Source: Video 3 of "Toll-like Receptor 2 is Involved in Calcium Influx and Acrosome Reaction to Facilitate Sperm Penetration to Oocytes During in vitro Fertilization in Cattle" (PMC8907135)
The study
The authors pre-treat frozen-thawed bull sperm with a blocker (CU-CPT22) or an activator (Pam3Cys) of Toll-like receptor 2 (TLR2), then test fertilization in vitro, binding to the egg coat, motility, the acrosome reaction and intracellular calcium.

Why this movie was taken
It is the solvent control (0.05% ethanol, no TLR2 drug) for the activator movie. Swim-up sperm were treated for 30 min, washed and loaded with the calcium dye Fluo-4 AM (green, brighter when intracellular calcium is higher). The calcium ionophore A23187 (1 µM) was added after the first five readings, taken 1 min apart; later images are every 5 min, 1 h in total, 17 frames. Single panel, fluorescence microscope, original magnification ×200; printed clock 00:00:00 to 01:00:00; no scale bar seen. In the analysis, each sperm head was the measured region.

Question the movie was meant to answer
How does the Fluo-4 signal of individual control sperm behave over the hour, before and after ionophore addition?

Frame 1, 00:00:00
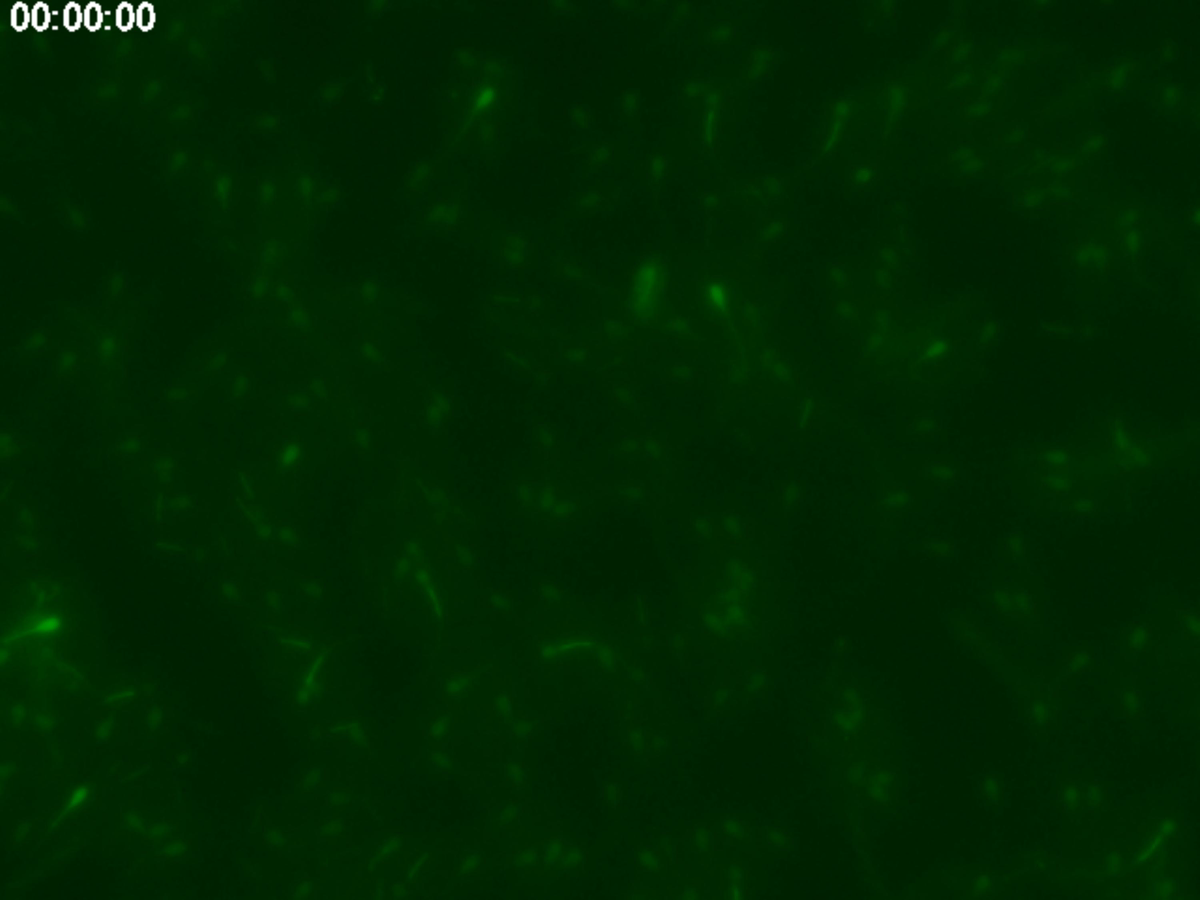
These are frozen-thawed bull sperm, each with a flat head carrying the nucleus and acrosome, a midpiece wrapped in mitochondria, and a flagellum. In resting sperm, calcium pumps and exchangers keep cytosolic calcium far below the level outside. Regulated entry, largely through CatSper channels in the flagellum, normally raises it to drive hyperactivation and help trigger the acrosome reaction. A23187 will bypass those channels by carrying calcium across membranes, so the movie will probe how control cells, exposed only to ethanol, handle an imposed load.

Before ionophore, most sperm appear to be at rest: their heads give a weak, similar Fluo-4 signal, barely above background. The population is already uneven, however. Several cells have a midpiece brighter than the head, seen as a short rod behind it, which may reflect mitochondrial calcium or dye trapped in that compartment. A few others have strongly fluorescent heads, some with a visible tail, and probably have raised calcium, perhaps because freezing damaged their membranes. Fluo-4 is not ratiometric, so uneven dye loading could also contribute; changes within each cell will be more informative than this snapshot. One frame cannot show which sperm are motile or acrosome-reacted.

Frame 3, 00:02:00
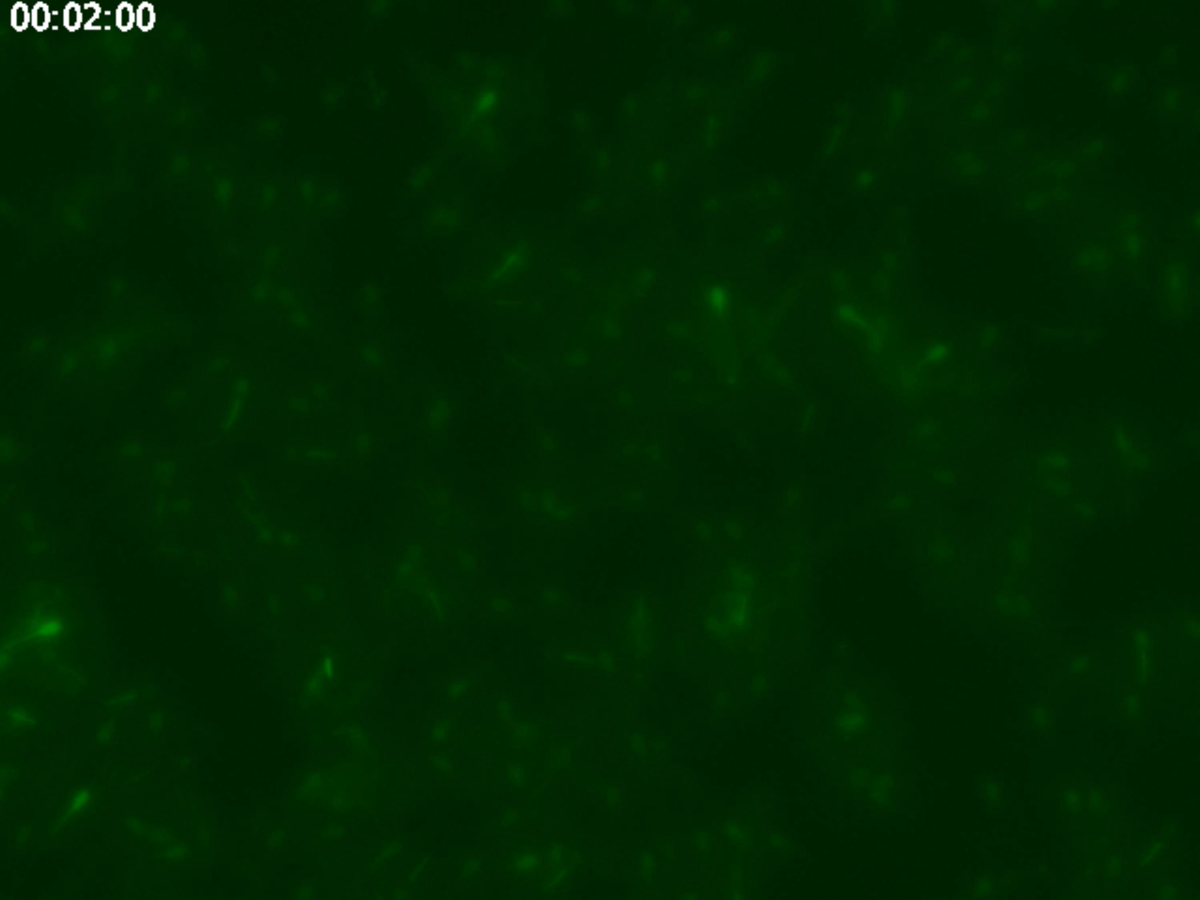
Without ionophore, most control sperm hold a low calcium signal. The settled heads lose about a sixth of their weak Fluo-4 fluorescence in the first minute, as bleaching would explain, and then level off. Several bright-headed cells remain bright across all three readings, so their signal is sustained, consistent with stably raised calcium or heavier dye loading.

A few settled sperm behave differently: their midpiece lights up suddenly, in some together with the head, and has dimmed by the next reading. One toward the lower right does this at one minute; by two minutes its midpiece signal has more than halved. Two others, whose heads have not moved, light up at two minutes. Since each is a stationary cell, this is a change within the sperm and not the arrival of a swimmer. A failing membrane probably lets calcium in, after which mitochondria take it up and dye starts to escape; a flagellum that stops beating would also make its midpiece easier to see. The rods that were bright at the start and fade mostly within the first minute may be late stages of the same event, although bleaching could contribute.

Other sperm are clearly motile: some bright cells vanish and some smear into streaks during the exposure, so their flagella still drive swimming.

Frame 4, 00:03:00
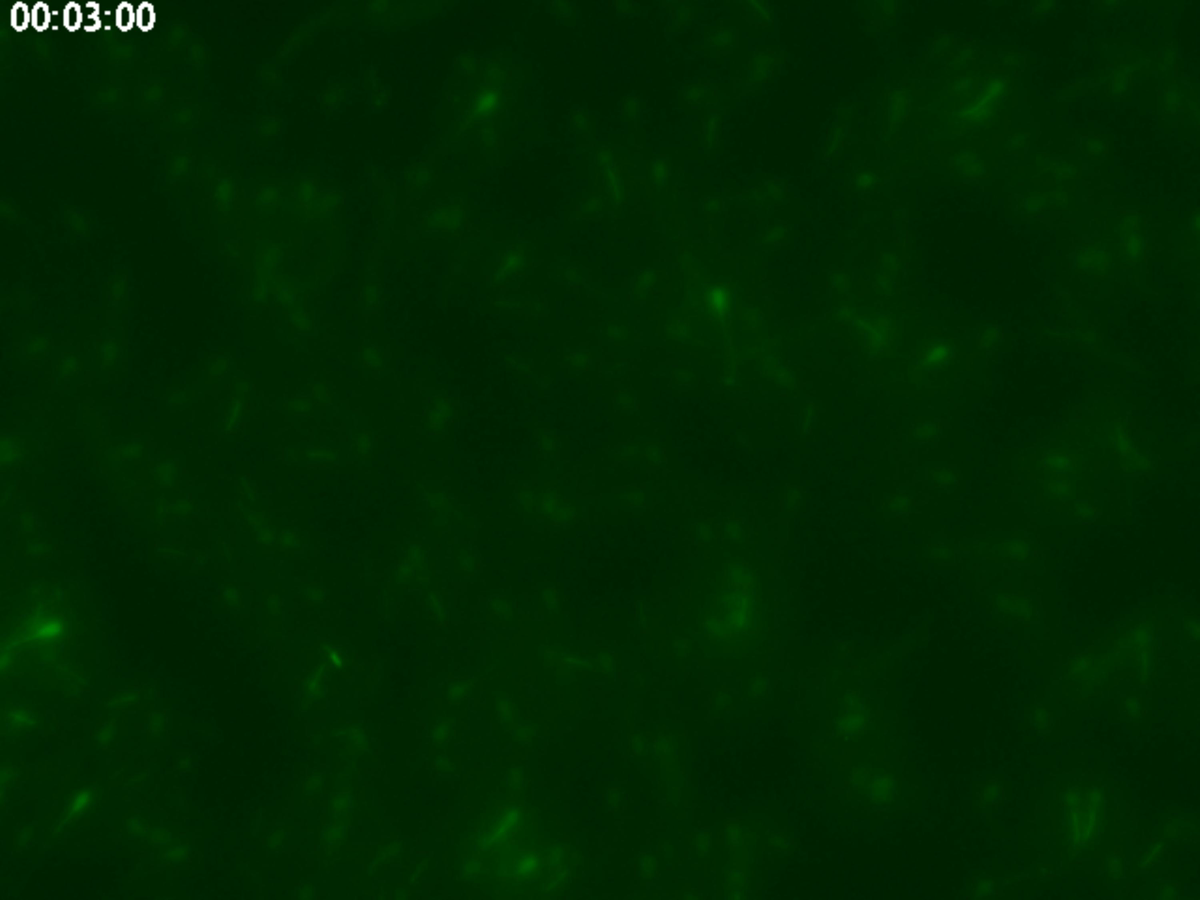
Most control sperm are still holding their resting calcium level in this fourth reading before ionophore. The settled heads keep almost the same weak Fluo-4 signal, and a small clump keeps its brightness, so there is no sign of a coordinated rise. The bright-headed cells that stay put also remain bright.

Individual sperm, however, continue to have sudden events. At least five settled sperm that had weak heads and no visible midpiece a minute ago now show a bright midpiece, and in two of them the head is bright as well. Two are neighbours lying side by side in the lower right: both heads were already there, and their two midpieces now appear as a V. Their stillness rules out swimmers arriving. The likeliest reading is abrupt calcium entry through a failing membrane, with the mitochondria-rich midpiece taking up much of it; freezing damage or the excitation light could be the trigger. A beat that stops would also sharpen the midpiece, but would not by itself brighten a head.

Midpieces that lit up earlier have dimmed further. Faint smears elsewhere show that some sperm are still swimming, so dynein-driven beating continues in them.

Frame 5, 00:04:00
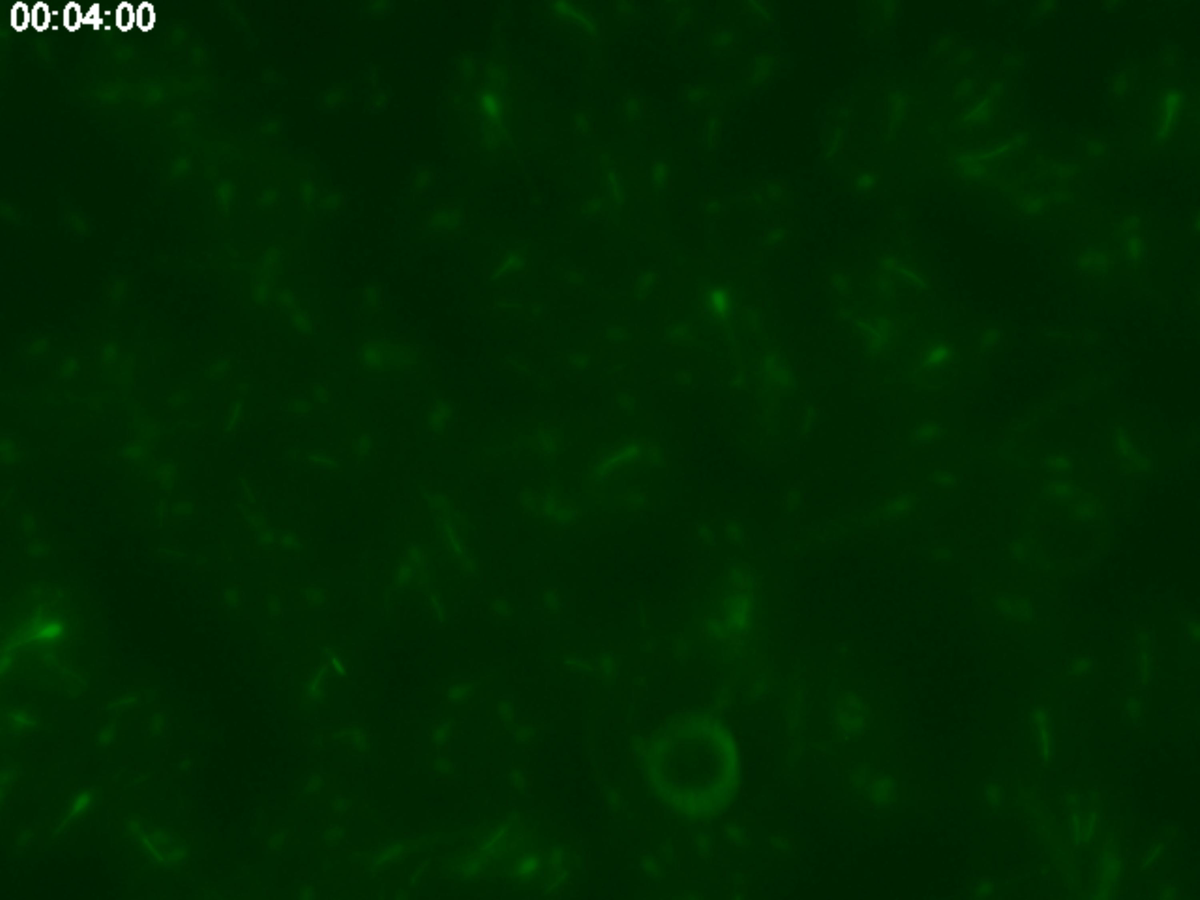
Control sperm complete the five-reading baseline without a coordinated calcium rise. Most settled heads hold a similarly weak Fluo-4 signal, and the persistent bright-headed cells stay bright. The next readings follow ionophore addition, so settled heads can be compared with their own baseline.

Single-cell events go on at a few per minute. At least five more settled sperm, in the centre and right of the field, now show a bright midpiece where none was visible a minute ago, while those that lit up at three minutes have mostly dimmed. The neighbouring V pair has faded by about a third, and its heads are now weak. A sudden rise followed by decay in a cell that does not move fits calcium entering through a failing membrane and dye then leaking out, leaving some in the midpiece; bleaching of that remnant could add to the decay. Some other sperm still smear as they swim.

The large ring low in the field was absent a minute ago. It is several head-lengths across, with a smaller faint ring nearby, so it is probably a bright cell or particle drifting above the focal plane. A sperm circling during the exposure is possible, but the ring is not evidence of calcium entry.

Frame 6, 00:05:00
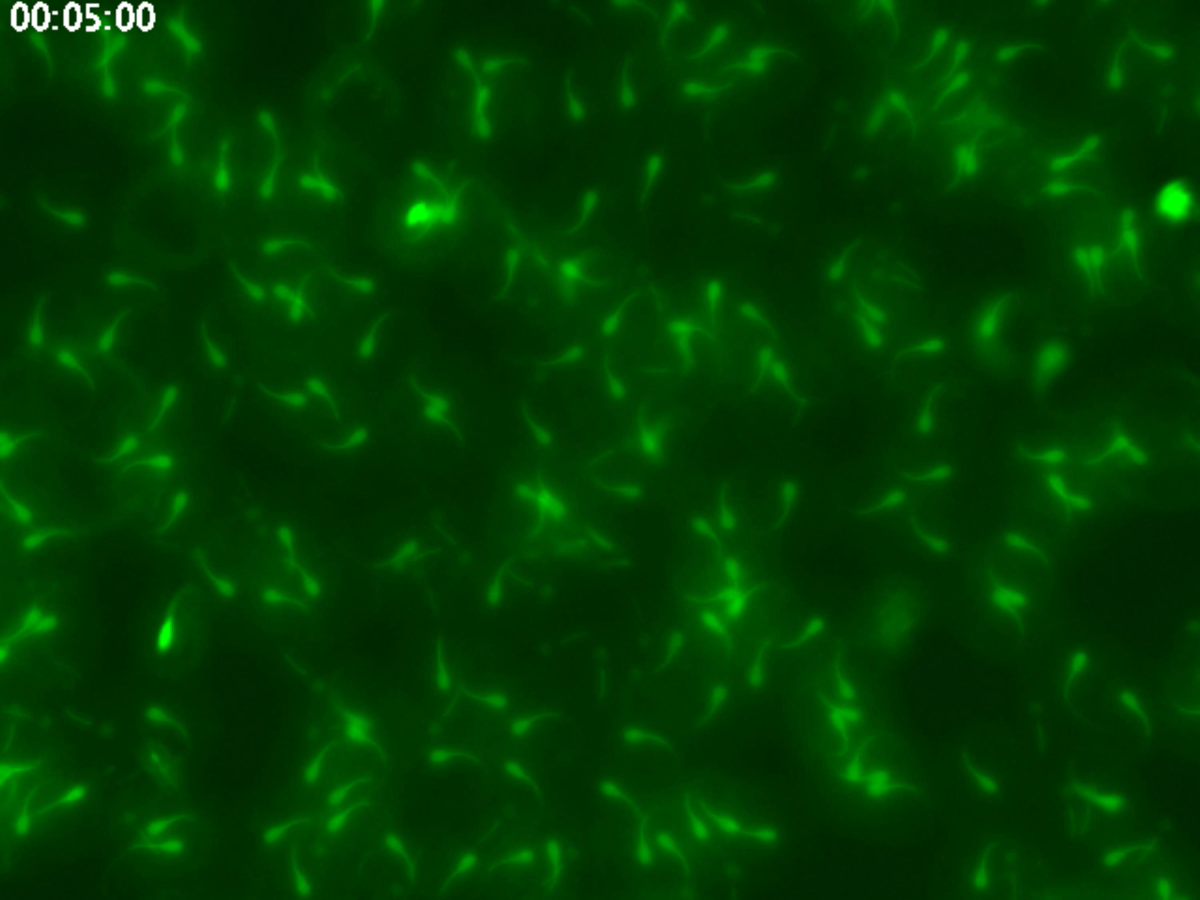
Ionophore has overwhelmed calcium control in most of the population within one reading. A23187 exchanges calcium for protons across membranes, so calcium probably floods in faster than pumps can expel it, with release from internal stores possibly contributing. The field has only shifted by less than a head length, so many settled heads can be compared with their own baseline: their Fluo-4 signal rises about five-fold, and nearly nine in ten of those matched brighten clearly. The rise fills the head and tapers into the midpiece, often with more of the flagellum. Heads that were already bright at rest climb less, roughly one- to three-fold, as expected if their calcium was already raised.

The exceptions are informative. Most settled sperm whose midpieces had lit up and faded before ionophore stay dim, as a faint rod with a faint round head; the V pair is among them. Cells with a leaking membrane that have lost their dye could not report calcium, which supports membrane failure as the cause of those earlier events.

Many sperm have crisp, curved tails rather than streaks, suggesting slowed beating; A23187 stops motility in mouse (PMC5024339), and its 4-bromo derivative does so in boar sperm (PMC13627754), but one frame cannot prove it here. Several touch head to head, though crowding could explain that. Brightness does not show acrosome reaction.

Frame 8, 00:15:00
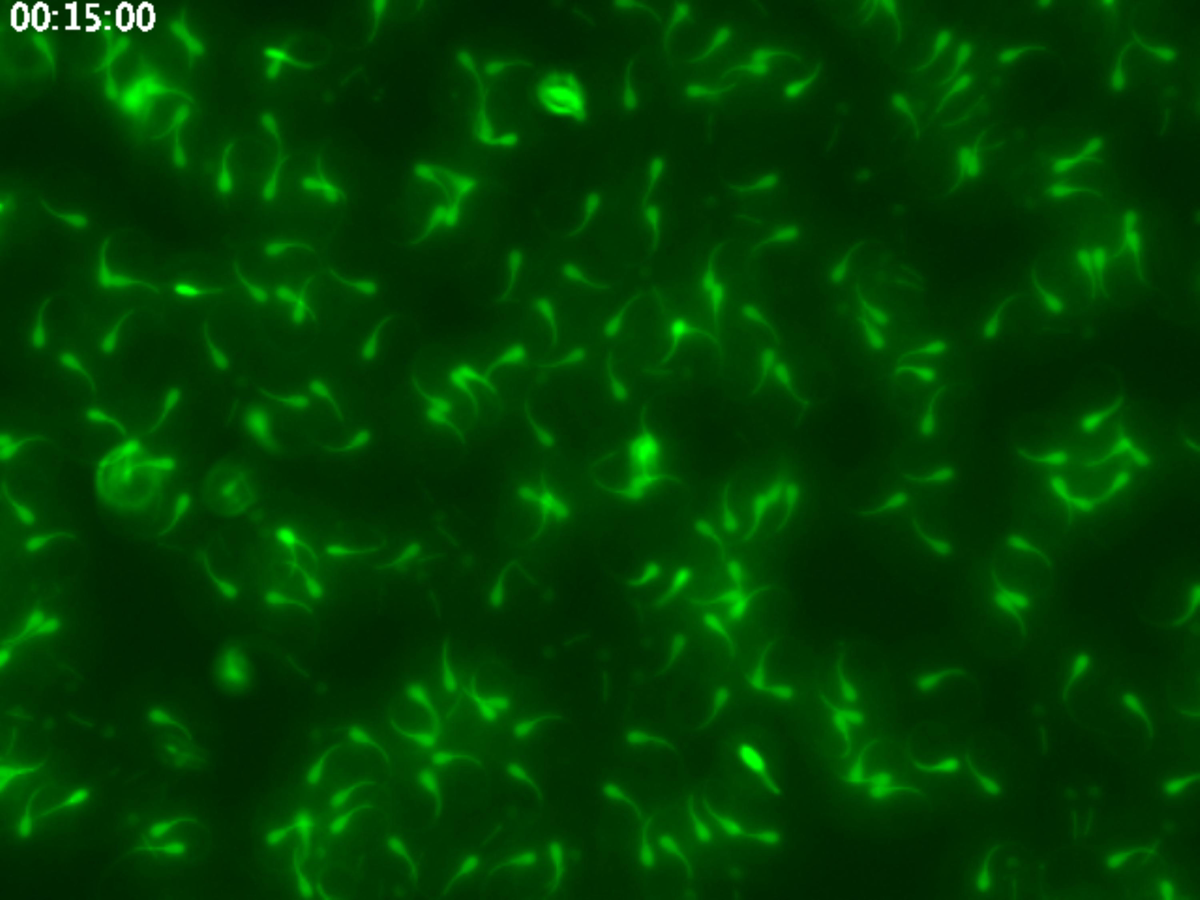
Control sperm are still accumulating calcium signal after the first abrupt rise. In settled cells the head Fluo-4 signal has grown by about a quarter in the ten minutes since the first post-ionophore reading, and the midpieces have gained a similar fraction. Influx through A23187 therefore probably still outpaces the export pumps. The dye is not yet saturated in most cells, or their signal could not keep growing.

Many flagella keep the same curve in the same place, which strengthens the case that beating has stopped. High calcium probably locks the axoneme, perhaps with ATP loss as mitochondria are overloaded.

More sperm occupy the focal plane, and some head-to-head groups have gained members. Out-of-focus rings and blurs suggest cells sinking from above, so the extra fluorescence of the whole field includes arrivals, but the rise within settled heads does not. Sticky heads could help the groups form, but settling may suffice. The brightest bodies change position or disappear between readings, so their calcium cannot be followed. The faint rods stay dim, as expected for damaged, dye-depleted cells.

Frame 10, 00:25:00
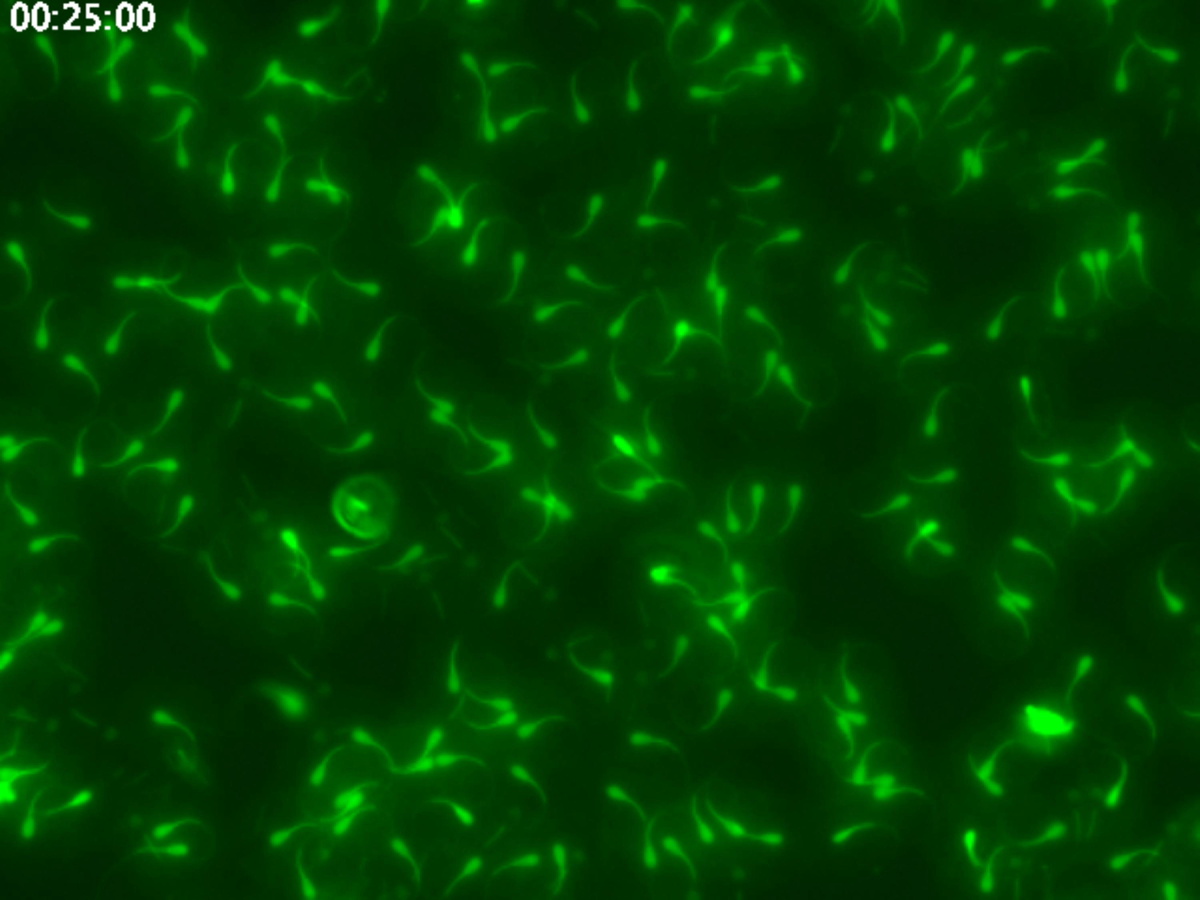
Control sperm are still loading calcium, but more slowly. Settled heads gain about a tenth in Fluo-4 signal over these ten minutes, reaching roughly 1.4 times their first post-ionophore level, with no general fall toward baseline. A23187 entry therefore probably still exceeds export by the plasma-membrane pumps, while the slowing suggests that entry and export are drawing closer or that the dye is filling. The faint paired rods in the lower field, two neighbouring sperm with dim round heads, stay dim, as expected for cells that lost their dye before the ionophore.

Many flagella keep exactly the same curve, supporting lasting immobilisation of those cells. Others change place between readings but still show crisp, bent tails, so drift of unattached, non-beating sperm is likelier than swimming; weak motility remains possible.

Head-to-head groups now lose members as well as gain them: one tight trio separates into three parallel cells. This weakens my suggestion of sticky heads and favours chance contact. The intensely bright bodies again come and go; the largest, wider than one head, is probably a clump or non-sperm cell, not a new calcium response.

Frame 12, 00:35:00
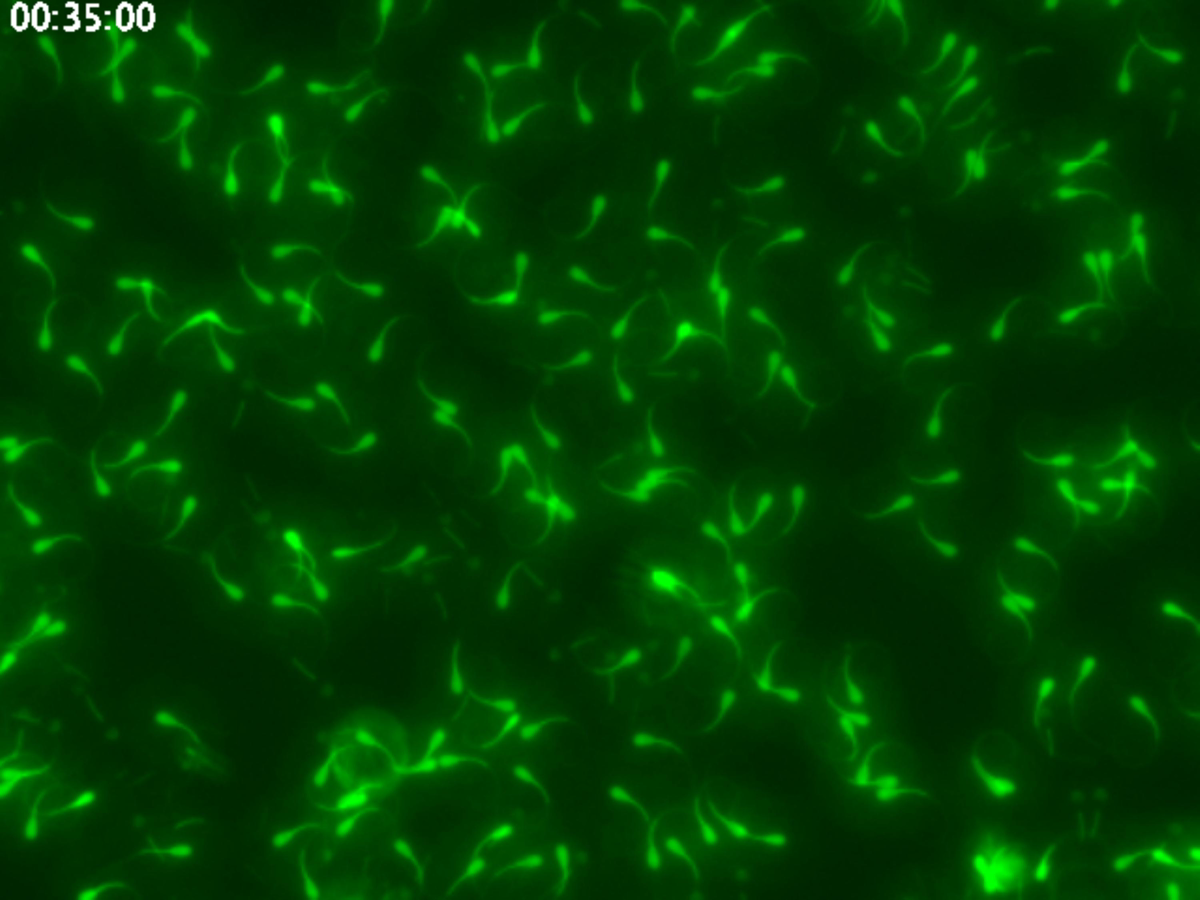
Control sperm keep a slowly rising calcium signal half an hour after the first post-ionophore reading, but one has probably lost its membrane barrier. Heads of settled cells have gained about another tenth since 25 minutes and now stand near 1.5 times their first post-ionophore level. A23187 entry probably still exceeds calcium export, and pumps short of ATP could contribute.

A settled sperm near the upper right departs from this. Its head brightened with the others until 25 minutes, fell by nearly half at 30, and is almost gone at 35, while a faint rod remains exactly where its midpiece lay. Because everything else keeps brightening, escape of Fluo-4 through a failing membrane fits better than recovery by the pumps; the remnant looks like the rods left by sperm that failed before ionophore.

Several curved tails continue as faint, nearly circular arcs. These may be distal flagella locked in a strong bend, as high calcium favours asymmetric bending in other sperm studies (PMC4415241), though out-of-focus halos could contribute. Most shapes stay fixed, but near the edge a sperm seems to pivot around its head. If it is one cell, its head may be stuck while flow or weak residual beating turns it, so immobilisation may not be universal. The intensely bright bodies' turnover again reflects drift.

